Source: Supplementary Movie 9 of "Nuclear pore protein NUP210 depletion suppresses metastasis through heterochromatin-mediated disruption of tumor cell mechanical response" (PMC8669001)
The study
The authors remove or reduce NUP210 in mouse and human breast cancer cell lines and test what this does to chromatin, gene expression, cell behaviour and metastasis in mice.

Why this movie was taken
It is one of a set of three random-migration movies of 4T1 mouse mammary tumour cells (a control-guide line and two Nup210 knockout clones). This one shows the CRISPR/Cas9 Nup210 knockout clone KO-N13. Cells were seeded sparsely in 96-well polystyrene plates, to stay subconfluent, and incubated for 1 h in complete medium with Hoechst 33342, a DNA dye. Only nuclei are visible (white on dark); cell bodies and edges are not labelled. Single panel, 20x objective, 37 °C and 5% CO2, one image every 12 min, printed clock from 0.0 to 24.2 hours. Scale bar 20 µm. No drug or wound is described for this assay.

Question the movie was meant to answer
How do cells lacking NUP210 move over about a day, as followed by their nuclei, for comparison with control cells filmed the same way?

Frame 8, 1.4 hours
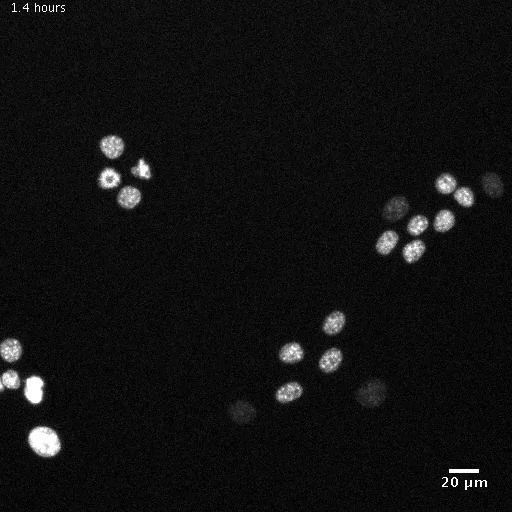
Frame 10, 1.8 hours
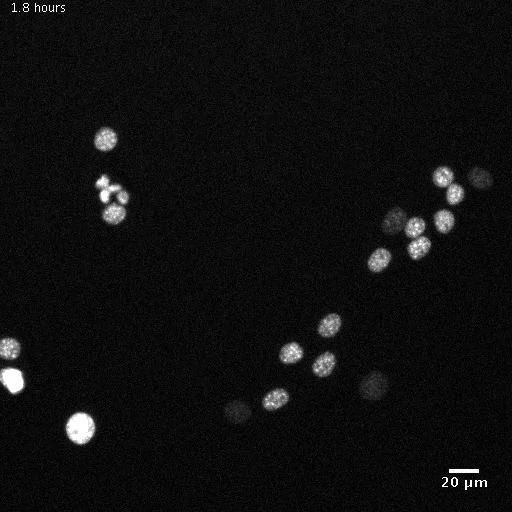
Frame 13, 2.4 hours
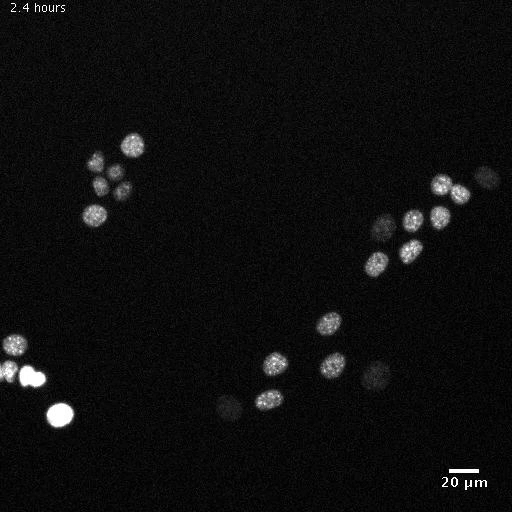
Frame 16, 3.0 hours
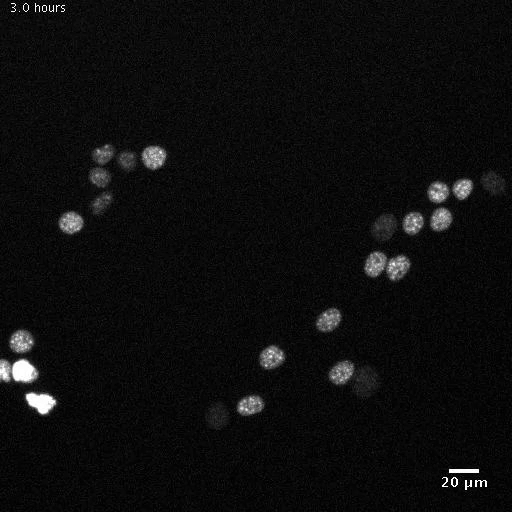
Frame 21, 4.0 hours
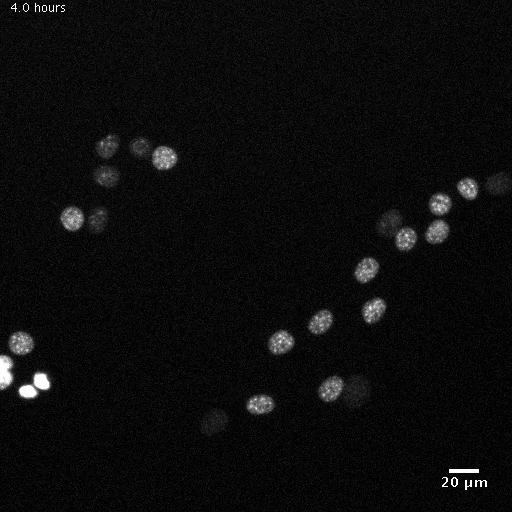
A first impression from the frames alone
Chromatin lobes that never clearly part, then two nuclei joined by a bright, branched junction for about 19 h: possible unresolved chromatin bridge in a cell that failed cytokinesis. Seen: the chromatin condenses (1.2-1.4 h) and becomes two unequal lobes joined by a neck (2.0-2.6 h). By 3.0 h it looks like one mass, then two nuclei at the field edge (4.0-5.4 h). No dark gap opens between the lobes. From about 4.8 h the junction carries a branched bright structure. By 19-24 h this is a vertical clump plus an oblique bar crossing the contact zone, and it travels with the pair for about 50 µm. A smooth overlap of two nuclei should give a lens of roughly summed signal. This structure is irregular and clumped and stays in the contact zone. Known: an unresolved bridge can make cytokinesis fail and leave a binucleate cell. Inference: late-resolving satellite DNA or a persistent bridge between the daughter nuclei. Overlapping chromocentres in two stacked nuclei remain a serious alternative, and saturation hides the critical anaphase frames.

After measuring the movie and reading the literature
Failed division leaves paired nuclei, bright DNA junction
In one film, the two largest and most strongly dyed nuclei (2 of 2) each try to divide but end as a joined pair with clumped bright DNA at the contact; in one of the two the clump appears only hours later, so the clump alone does not prove an unbroken DNA bridge.

The decisive claim, that the chromatin lobes never parted, cannot be tested: pair 1 is clipped, touches a neighbour and is partly off the left edge at the key frames. Its first lobes become L- or Y-shaped, then compact at frames 15-18, which irregular metaphase explains as well as a collapsed anaphase.

The late structure is real. A bright branched junction lasts from the first legible frames (about 24-28) to the end. The brightest pixels are 2.4-3.3 times enriched near the cleft, and the pattern is stable. In frames 96-122 a third or more of the overlap lens exceeds the two-body sum; in frames 44-68 none does, where clipping caps the test.

The second bright cell, not used by the reader, is the best internal comparison. It also ends as a joined pair with a star at the contact. Its neck falls to 124-164 at frames 20-23, brightens to 196-242 at 24-28, and is 142 at frame 34. It never reaches background, so a thin link is not excluded. Yet at frame 34 the bright foci are not enriched at the contact (0.85); enrichment then rises to 3.35 at frame 92. So in 1 of 2 pairs the junction pattern arises hours after mitosis, and the clump alone is not evidence of an inherited bridge. Projection remains live: the star appears as the lobes begin to overlap, and loses shape as they slide.

Both failing cells (2 of 2) were the largest and brightest, about twice the area and three times the clipped signal of ordinary neighbours. Two moderately labelled cells divided cleanly. Ploidy, dye load and light are confounded. A Hoechst-derived dye can cause severe bridges under imaging light; the dose here, 200 ng/ml for 1 h, exceeds a published safe 8 ng/ml, with a different schedule.

The control movie has 3 measured two-lobed nuclei, so that shape is not specific to the knockout. Their foci are mostly scattered, though one fit (2.6) overlaps pair 1's range, and they are dimmer. KO-N9 could not be scored.

The paper uses these movies only for migration. Binucleation through persistent bridges is already published. I commit to failed or restitutive division (85%); for the junction, clustering (45%) ahead of a bridge (30%) and projection (25%). With two cells, one plane and no envelope marker, this is a modest lead, and no role for NUP210 is shown.

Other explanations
1. Persistent chromatin bridge (about 30%). FOR: pair 1's lobes are one blob at 11-14, its junction is bright when first legible, and intensity exceeds the two-body sum in late frames; pair 2's neck never falls to background. AGAINST: in pair 2 the star grows after a stage with enrichment 0.85; the object is a thick clump, not a thread; frames 11-14 may be irregular or multipolar metaphase. 
2. Projection of foci in two overlapping nuclei (about 25%). FOR: pair 2's star appears as its lobes begin to overlap and changes as they slide (junction correlation 0.58 frames 92-122; lobe spacing 24.8 to 17.0 px). AGAINST: in pair 1 most bright pixels lie outside the fitted lens, and the late frames exceed the sum of body medians; but summed bright foci could do that too. 
3. Slippage or restitution into one deeply lobed nucleus: FOR, compact mass at frames 15-18; not separable without an envelope label. 
4. Dye/light damage as upstream cause: compatible with all. FOR: the 2 brightest cells fail; a Hoechst-derived dye causes light- and dose-dependent bridges. AGAINST: brightness and size are confounded, n=2, no undyed control. 
5. Saturation: explains the early featureless fusion, and limits every intensity test, but not the shape of the late structure.

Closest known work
Nearest: PMC3343085 (opened). Human mammary cells with H2B-GFP; persistent anaphase bridges cause furrow regression and binucleation 4.6-12 h after anaphase, with nuclear strings still seen at 21.3 h. Same: epithelial cells, long-lived link, binucleate outcome. Differs: human, visible strings, known telomere damage. Left as new: only the thick branched heterochromatin-like clump at the contact, and its late appearance in 1 of 2 mouse pairs. 
PMC10509460 (opened): SiR-Hoechst plus imaging light gives severe bridges obstructing segregation and cytokinesis; differs in dye, human lines, and mainly non-centromeric entanglement. 
PMC11468280 (opened): about 8 ng/ml Hoechst 33342 harmless for long imaging; this movie used 200 ng/ml, but for 1 h only. 
PMC11231352 and PMC12217976 (search openings only, not opened): Top2 inhibition linking clustered repeats; BLM bridge signalling. Leads, not tests.

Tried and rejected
Threshold splitting of pair 1 to find an early gap: uninformative (clipping, neighbour, field edge). Two-circle overlap-sum test: disfavours a smooth lens in late pair 1, cannot separate a bridge from unevenly placed foci; in pair 2 only 0-34% of the lens exceeds 1.1x the sum, so it is weaker there. Rigidity: pair 1's lobes correlate nearly as well as its junction. A control nucleus with bright bars is one lobed nucleus, not a matched case. One control fit (cTop frame 81) took in neighbours and was discarded. Searches for chromocentre clustering at binucleate contacts gave no direct match, among ten-search-limited openly licensed papers.

